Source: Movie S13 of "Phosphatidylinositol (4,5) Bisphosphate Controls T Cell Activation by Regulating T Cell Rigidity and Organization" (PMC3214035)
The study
The authors mix primary mouse T cells with antigen-presenting cells (APCs), film the encounters at 37°C, and test how the membrane lipid PIP2 and the PIP5K enzymes that make it affect T cell activation.

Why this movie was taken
It shows one of the altered conditions. The 5C.C7 T cells were transduced to overexpress the enzyme isoform PIP5K γ90 (not fluorescent) together with TCRζ-GFP, which reports where the T cell receptor is. The APCs are CH27 B lymphoma cells with 10 µM MCC agonist peptide. Images were taken every 20 s; playback is 2 frames per second. The paper describes DIC (transmitted light) on top and, below, a top-down maximum projection of GFP in rainbow false colour (blue low, red high). The two frames checked show only a grey DIC-like view, so the GFP panel may be missing from this file. No clock or scale bar is visible in these frames.

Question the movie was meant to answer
How do the T cell and APC interact over time, and, if GFP is visible, where in the T cell is the receptor at each stage?

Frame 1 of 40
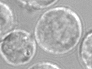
A T cell reads an APC by pressing its membrane against it: TCRs engage agonist MCC peptide held on MHC class II, and signalling normally drives actin to spread the T cell into a flat interface, the immunological synapse, where receptors gather, often at the centre. PIP2 bears on several of these steps. It is the substrate PLCγ cleaves to raise calcium, and it tethers the actin cortex to the membrane through proteins such as ERMs and talin. Extra PIP5K γ90 should raise PIP2 synthesis, so the experiment asks whether this changes how the T cell couples to the APC and arranges its receptor. One possibility is a stiffer cortex that resists spreading.

At this moment there is no clear sign of a mature synapse. The large round cell is probably a CH27 APC, and the smaller cell beside it, with refractile vesicles, is probably the T cell, though transmitted light alone cannot prove either identity. Their edges nearly meet, yet both keep their curvature, as expected of cells under cortical tension before, or just at, first contact. The smaller cell also lies close against another neighbour, so its eventual partner is uncertain. TCRζ-GFP is not visible here, so receptor position cannot be judged.

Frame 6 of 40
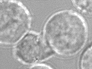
The T cell has now engaged two neighbours at once, both probably APCs. It touches the large right-hand cell within about 20 s, then by about 60 s spreads along it, pushing out a broad, organelle-poor, wedge-shaped front that follows the partner's curve while that partner stays round. The refractile vesicles stay behind this front, so it is probably an actin-driven lamella, as expected when TCR signalling through Rac and Arp2/3 adds to integrin adhesion. Crowding could press cells together, but would not readily produce a tapered protrusion.

On the opposite side, the T cell and its left-hand neighbour share a straight, sustained interface. In hindsight the T cell edge there was already flattened in the first frame, so I understated that contact.

If this is the transduced cell, extra PIP5K γ90 has not prevented spreading, which weakens the simplest stiff-cortex idea without excluding a slower or less stable response. Without GFP, we cannot tell which interface gathers receptor.

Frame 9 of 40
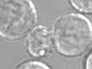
The T cell is losing its broad spread front within about a minute, so the spreading reported earlier was, at least in this focal plane, short-lived. At 20 s the wedge is still there, but a narrow gap seems to separate part of it from the right-hand APC. By 40 s it has shortened into a blunt lobe, and by 60 s the cell body is rounder, with only faint material and perhaps a thin strand reaching the partner. Probably actin assembly at the front no longer outpaces cortical tension and myosin contraction, and adhesion is too weak to hold the edge. Focus also shifts, so a thin lamella could persist unseen, and the vesicles' greater brightness need not mean new vesicles.

The left-hand contact persists but is less straight, as both cells regain curvature. Failure to sustain spreading would fit a stiffer, PIP2-tethered cortex, which I had partly discounted, but normal T cells also retract, and without GFP the receptor's position remains unknown.

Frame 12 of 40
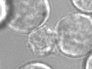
The T cell re-engages the right-hand APC after its retraction, so losing the broad front did not end the encounter. For about 40 s it stays compact, with a narrow gap along much of that side, though faint material low on the T cell still reaches toward the partner, perhaps a residual adhesive process. By 60 s the gap has closed and the T cell edge lies against the APC again.

Actin-driven protrusion may contribute, but crowding probably matters too. The left-hand APC shifts toward and over the T cell, farther than its neighbours move. A strongly refractile cell arrives behind this APC, but it is far out of focus and its image overlaps the APC's, so it probably lies at another level and need not be pushing. Along this APC the T cell now has a straighter, longer border ending in a thin membrane extension, so the earlier loss of flattening was temporary. The T cell also becomes angular, which shows a deformable cortex rather than a rigid one.

Neither contact is shown to be a signalling synapse, because receptor position is still invisible.

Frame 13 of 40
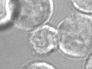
The T cell pulls itself back into a compact, rounded body within 20 s while keeping both neighbours, so cortical contraction is probably outweighing protrusion without breaking adhesion. Its angular lower border smooths out, and the faint process that reached low along the right-hand APC is no longer distinct. What remains there is a short contact at the T cell's upper and middle flank, rather than a broad, flattened interface.

Along the left-hand APC, the thin free extension is replaced by a thick, rounded shoulder. The membrane either retracted or cytoplasm filled in behind it; a small focus change could add to this. A thin edge still trails beneath that APC at the opposite end of the border.

The APC and the cell behind it keep shifting together, but other cells also move the same way, so some of the displacement I attributed to crowding may be shared drift.

Such quick reshaping shows a dynamic cortex, but does not isolate an effect of PIP5K γ90.

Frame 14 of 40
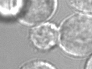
The T cell stays bound to the left-hand APC and travels with it, while sliding a short way along the right-hand one. Over these 20 s, the T cell body, its bright vesicles and the thin edge beneath the left-hand APC all move the same way as that APC. The right-hand APC and the cell below barely move, so this is local movement, and shared drift, which I suggested last time, does not explain it here. The refractile cell shifts furthest, but it overlaps the left-hand APC at what is probably another level, so it is a doubtful source of push; the motility of the T cell or the APC could drive the movement instead.

Co-movement suggests that the left-hand adhesion, probably integrin-based, resists displacement better than the right-hand one, where membrane can slip without letting go. There, the T cell keeps a narrow, organelle-poor zone against the APC, while its free border becomes rounder. The brighter outlines reflect focus. The T cell has not rebuilt the broad front, and which contact holds receptor remains unknown.

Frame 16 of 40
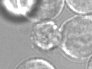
The T cell shifts its engagement toward the right-hand APC over these 40 s. Its granular cytoplasm moves into the organelle-poor zone beside that APC, whose border, convex until now, becomes flattened or slightly indented. A lamella being filled by organelles fits this, as would cell-body movement behind a new protrusion; overlap of the two cells in depth could also mimic the indentation. The contact is repositioned rather than simply enlarged, since the upper corner that bridged to the APC now shows a gap.

The left-hand APC travels farther than the T cell and reaches another neighbour, so their border slips and the T cell's pointed extension beneath it is lost. This weakens my inference that the left-hand adhesion resists displacement better.

On the T cell's free side, small beads lie just outside its receding edge, probably retraction fibres or shed membrane. Organelle movement may reflect polarisation, but without GFP it does not show receptor clustering.

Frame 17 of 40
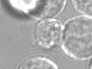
The T cell extends its engagement with the right-hand APC within 20 s. The upper-corner gap closes, and the T cell membrane now curves around the large bright vesicle that had sat at its edge and meets the APC beyond it. From there, the two cells face each other along a straighter border, with only a thin, organelle-poor strip between the T cell's granules and the APC. My earlier reading of a repositioned rather than enlarged contact therefore held only briefly.

Local actin protrusion followed by integrin adhesion could zip the membranes together. The two cells also begin to roll as a unit: the T cell moves about 5° around the APC, and the APC's internal texture turns by a similar amount in the same sense. The refractile cell moves farther, but it overlaps the left-hand APC at another level, so pushing by it is doubtful. The sharper outlines partly reflect focus.

The T cell also keeps a flattened border under the left-hand APC, and its free side straightens as most external beads disappear, so it becomes boxy. Several vesicles remain away from the right-hand contact, which argues against complete organelle polarisation. Receptor position is still unknown.

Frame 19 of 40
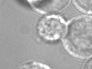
The T cell presses into the right-hand APC while its own body rounds up, so the contact is now a curved cup rather than a flat interface. During the first 20 s its free side and granular body pull in toward that APC, leaving a small bead behind, probably a retraction fibre remnant or shed membrane. By 40 s the boxy outline is gone, and a smooth, organelle-poor bulge indents the APC border, with sharp corners at both ends. The T cell's rim becomes strongly refractile while the APC's outline stays much the same, so the T cell itself has rounded up or changed height. This fits adhesion holding the two membranes while cortical tension rounds the T cell; a softer APC would yield, though overlap in depth could look similar.

The T cell moves with the left-hand APC and about 7° around the right-hand one, while keeping both as neighbours. Its border with the left-hand APC becomes a shorter contact against a convex T cell edge. The refractile cell drifts away without either contact being lost, so it was not holding the cells together.

Bright vesicles sit near the corners rather than the centre of the interface, giving no clear sign of organelle docking. Receptor position remains unknown.

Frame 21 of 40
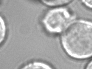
The T cell re-spreads over the right-hand APC, replacing the inward bulge with a thin, organelle-poor front, and swings roughly 15° around that APC as it does so. For the first 20 s the rounded bulge still indents the APC, while a small piece of membrane appears just beyond the upper corner of the contact. By 40 s the APC is convex again, and T cell membrane follows its curve past the large vesicle to a tapered tip. Renewed actin assembly with integrin adhesion could do this. The indentation was therefore brief, and may have been partly overlap in depth, because focus shifts here too.

The opposite side of the T cell sharpens into a point, so the cell looks polarised along the contact axis, perhaps through rear contraction or a lingering tether. The left-hand APC stays beside it, now above the T cell. A dark gap appears between them, but a dark fringe forms around every cell in the same step, so this does not show that the contact has loosened.

Spreading thus remains possible after retraction, arguing against a permanently rigid cortex. Bright vesicles still flank the contact, and receptor position remains unknown.

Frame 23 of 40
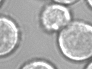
The T cell again withdraws its spread front from the right-hand APC and rounds up, so the second spreading lasted no longer in this plane than the first. Within 20 s the tapered tip shortens into a smooth, organelle-poor bulge against the APC, while a thin spike briefly projects from the upper corner, perhaps a retraction fibre or filopodium. By 40 s the bulge and spike are gone, a dark gap marks the lower part of the interface, and only a short contact seems to remain. Cortical contraction probably outweighs actin assembly and adhesion again. Focus stays similar over these 40 s, which favours real withdrawal, although a front outside this plane could persist.

Attachment is not lost, because the two cells turn together. The T cell moves about 13° around the APC, and the APC's internal texture turns by about the same angle in the same sense, so the contact is carried along rather than sliding.

The free-side point disappears too, so the polarised shape was temporary. The large vesicle can no longer be separated from the bright rim at this focus. Spreading and retraction have now each occurred twice, but without controls or GFP this cannot be assigned to PIP5K γ90.

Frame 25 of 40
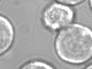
The T cell rebuilds its contact with the right-hand APC while the two cells roll together, without putting out another broad, tapered front. At 20 s its side facing the APC straightens into a pale zone between two refractile corners, though a dark gap still runs along the lower interface. By 40 s most of that gap has closed, leaving a notch at the lower corner, and the two cells share a flattened border. Local actin protrusion with integrin adhesion could do this. The T cell moves about 11° further around the APC, and the APC's internal texture turns about 7° in the same sense, so most of this movement is joint turning, with little room for slip between the membranes. The neighbour above, which is the earlier left-hand APC, keeps its place beside the T cell, so all three cells may be turning as one cluster.

The T cell turns from round to angular, including a straighter side facing that neighbour, so its cortex still remodels, although sharper focus exaggerates the edges. The spread front is short-lived, but attachment survives its retraction. Bright material stays by the lower corner, giving no clear sign of organelle docking, and receptor position remains unknown.

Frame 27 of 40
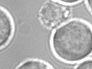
The T cell holds a broad, flat interface with the right-hand APC, at least in the plane now in view. At 20 s it looks rounder and meets the APC over a short border with a notch at the lower corner. By 40 s the APC's curve is visibly flattened along a straight contact between the two corners, and a thin, organelle-poor fringe of T cell extends past a bright vesicle at the upper corner. Integrin adhesion with actin-driven spreading could make such an interface.

The whole field changes focus in that last step, so the T cell's apparent expansion and the newly resolved granules may be a different level of the same cell rather than 20 s of growth. This also weakens my account of repeated spreading and retraction: some cycles may have been focus moving between a rounded level and a spread one. The bright vesicle flanks the interface, and receptor position remains unknown.

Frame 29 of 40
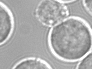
The T cell keeps its interface with the right-hand APC for another 40 s, and the two membranes probably come closer together, since the refractile rim between them thins to a faint line by the end. The contact does not clearly lengthen, which suggests settled adhesion rather than fresh spreading. The fringe beyond the upper vesicles is no longer distinct by 20 s, when the interface also looks slightly wavy, so the spread edge again seems less stable than the attachment. Small focus changes could contribute to both.

The T cell and APC shift together, but so do the other cells, so this is not evidence of pulling. The right-hand APC also flattens against the cell below, probably another APC, so a straight border alone does not demonstrate TCR signalling.

Bright vesicles remain mainly near the two contact corners, with no clear move to its centre. Receptor position is still unknown.

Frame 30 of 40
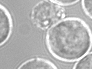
The T cell stays attached to the right-hand APC and swings a short way back around it in 20 s. The T cell body and both vesicle groups move farther than the APC, in the same direction, and the T cell's lower edge now hangs slightly beyond the contact corner. The APC's internal texture probably turns the same way by several degrees, so at least part of this is the pair turning back together. The rest could be adhesion that slips without releasing, with integrin bonds or the cortex beneath them turning over. The neighbour above, the earlier left-hand APC, borders more of the T cell and could be helping to displace it; the T cell's own motility could also contribute.

The interface is about the same length, but its line has become broader and more curved as the APC partly regains its convexity. The tight apposition I inferred last time was therefore either brief or partly focus.

The free side looks more uneven and beaded, perhaps from small ruffles or blebs, without a new spread front. Bright vesicles still flank the contact, giving no sign of docking at its centre, and receptor position remains unknown.

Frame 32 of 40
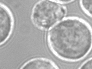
The T cell keeps its attachment to the right-hand APC for another 40 s while that APC separates from the cell below it. Their flattened border opens into a clear gap as the lower cell moves away, and the APC becomes rounder there. The T cell contact keeps roughly its previous length, so it outlasts a neighbouring contact that was probably loose crowding. This fits adhesion between T cell and APC, probably through integrins, but the two contacts need not have been pulled equally.

The T cell's beaded, uneven free edge gives way to a smooth, rounded outline by 40 s, as cortical tension would produce if small ruffles or blebs were withdrawn. Its vesicles lose contrast at the same time, so a focus change contributes and the surface may have changed less than it appears. The upper vesicle area now sits behind a thin, rounded membrane edge.

No broad front returns, and receptor position remains unknown.

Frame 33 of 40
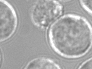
The T cell probably loosens its grip on the right-hand APC without leaving it. Within 20 s their shared border resolves into two roughly parallel edges with a thin dark strip between them, and the APC's flattened side bows outward again. Weaker adhesion, with each cell's cortical tension restoring its curve, would look like this. The focus level changes too, however, and an optical fringe around the APC runs into this border, so the strip is not proof that the membranes have parted.

The thin edge beyond the upper vesicle area is no longer distinct, and the T cell now ends in a beaded rim there, perhaps because a small protrusion was withdrawn. Beads also reappear on its free side as the vesicles sharpen, so the smoothing I reported last time was probably mostly focus.

The neighbour above leaves the view as other cells shift the same way, so whether it still touches the T cell cannot be judged. Bright vesicles still flank the contact; receptor position remains unknown.

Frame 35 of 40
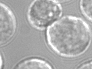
The T cell keeps its grip on the right-hand APC and probably presses into it again. By 20 s the two parallel edges have merged into one straight border, so the loosening I inferred last time was brief or mostly optical. By 40 s the APC is flattened, perhaps slightly indented, with a sharp lower corner, and the T cell bulges around that corner as a smooth, organelle-poor lobe. Adhesion holding the membranes while cortical tension rounds the T cell would produce this, as in the earlier cup-shaped contact; overlap in depth could mimic it.

The T cell's apparent enlargement and the loss of its beaded edge coincide with a field-wide focus change, so they are not evidence of 40 s of spreading. The lower bright vesicle fades for perhaps the same reason. One upper vesicle now lies deeper inside the cell, behind the contact's middle, but still well short of the membrane, so docking is not shown. Receptor position remains unknown.

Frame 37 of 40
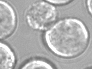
The T cell stays attached to the right-hand APC but pulls its margin in, leaving a narrower, organelle-poor zone between its granules and the partner. By 20 s the smooth lobe around the lower corner has given way to a beaded edge and a short process that still reaches the APC, while a dark strip lies along the upper contact. By 40 s the process is no longer distinct, and a grey wedge of probable T cell cytoplasm borders the APC. Cortical contraction with adhesion retained could explain this, but focus changes across the field, so the shrinkage and beading may be largely optical.

The APC rounds up on its free side and loses most of the indentation, so the pressing I inferred last time was brief or partly overlap in depth. The neighbour above, probably the earlier left-hand APC, comes back into view as the T cell also shifts that way. It lies about as close as before, so the T cell has probably kept both partners; this does not show pushing.

The deeper bright vesicle blends into a granular cluster still set back from the contact, giving no sign of docking. Receptor position remains unknown.

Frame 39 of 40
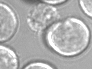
The T cell keeps its grip on the right-hand APC and probably extends its edge along it again, with a small fringe now at each end of the contact. For the first 20 s the two cells lie along a dark strip, with the T cell's margin faint. By 40 s the grey wedge is filled by granular cytoplasm, thin processes project past the lower corner, and beaded membrane reaches toward the upper one. Renewed actin protrusion on retained adhesion would fit this, though a focus change sharpens these structures and may simply reveal them.

The APC flattens along the contact and its bright rim is broken near the upper corner, perhaps by local indentation or by the T cell overlapping it in depth.

A single bright vesicle stands out behind the contact's middle but remains clear of the membrane, so docking is still not shown. The T cell thus remains attached near the end of the movie, yet without GFP neither a signalling synapse nor receptor position, nor any effect of PIP5K γ90 on them, can be established.

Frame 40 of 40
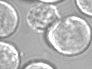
The T cell ends the movie still attached to the right-hand APC, drawing its loose processes in while keeping the flat contact. Over these 20 s the thin processes at the lower corner shorten into a compact, bright nub, and the beaded membrane at the upper corner becomes a continuous edge that tapers to the APC. Retraction at one corner with spreading at the other would fit actin turnover on stable adhesion, but the T cell's whole texture changes with focus, so the smooth upper edge may simply have come into view. The lower fringe I called renewed protrusion was therefore brief at best.

The APC keeps its flattened side and the break in its rim near the upper corner, which makes real deformation or overlap there more likely than a one-frame optical effect.

Bright granules lie closer behind the contact but are scattered, so docking is not shown. Overall, attachment outlasts each spread front; without GFP or controls, receptor position and the effect of PIP5K γ90 remain unresolved.

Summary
A T cell tests an APC by adhering to it, probably through integrins, and by spreading membrane over it while TCRs sample peptide–MHC. Actin assembly extends the contact; cortical tension rounds the cell again. Here the probable T cell starts beside two probable APCs, with one border already flattened (0 s). By 100 s it has pushed a broad, organelle-poor front along the right-hand APC, but it rounds up by 160 s and regains contact by 220 s. It then changes between angular and rounded shapes, spreads again by 400 s, and withdraws by 440 s. Between about 300 and 480 s the T cell swings roughly 50° around the right-hand APC, while that APC's interior turns by a similar angle in the same sense, so the pair rolls together. The left-hand APC ends up above the T cell and stays beside it whenever it is in view. From 520 s the T cell stays against the right-hand APC, usually along a flattened border, until 780 s, and the group turns partly back. Focus changes throughout, so some apparent spreading and retraction may be different levels of one cell.

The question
The movie answers the question partly. It shows interaction over time: early spreading (frame 6), withdrawal (frame 9), renewed contact (frame 12), a second brief spread and retraction (frames 21–23), then a broad interface (frame 27) and attachment to the end (frames 32–40). Contact is therefore started and kept, while spread fronts look short-lived in this plane. It does not answer where the receptor is at any stage, because no TCRζ-GFP is visible; vesicle positions cannot stand in for it. Nor can one cell show an effect of PIP5K γ90. In the control Movie S12 the T cell also puts out a broad front at coupling, rounds up within about 80 s and stays attached, so this sequence is not by itself a sign of γ90. Cell identities are also inferred, and adhesion does not prove signalling.

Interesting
1. Attachment outlasts spreading (frames 6–9, 21–23, 40). Adhesion and actin-driven spreading may be separately controlled, with stable integrin bonds beneath an unstable lamella. This matters because the γ90 isoform binds talin in vitro, and T cells lacking it adhere more through integrins after TCR signalling (reviewed in PMC3757496); extra γ90 might therefore weaken adhesion, yet this pair holds. Moderately sure of the attachment; less sure of the cycles because of focus. Test: fast 3D imaging of F-actin and LFA-1 in control and γ90 cells, with integrin blockade.

2. The T cell and its two neighbours turn as one cluster (frames 16–25). The two contacts stay roughly 100–125° apart around the T cell, and the bright vesicles keep flanking the right-hand contact as it turns. Mechanically coupled contacts carried by rolling explain this better than free slip, although the earlier movement (frames 6–16) includes slip. The control pair in Movie S12 also turns. Fairly sure of the joint turning; unsure what drives it. Test: surface fiducials on both cells of isolated pairs, with and without agonist peptide or integrin blockade.

3. Bright granules mostly flank the contact or stay set back from it (frames 19, 32, 40). In cytotoxic T cells, granules can reach the synapse after about 6 min (PMC4448150), so centrosome and vesicle polarisation may be incomplete here. Low confidence: these granules are unidentified, this is not known to be a cytotoxic cell, and only one plane is seen. Test: label centrosome and lysosomes together with TCRζ in 3D, comparing γ90 with control.

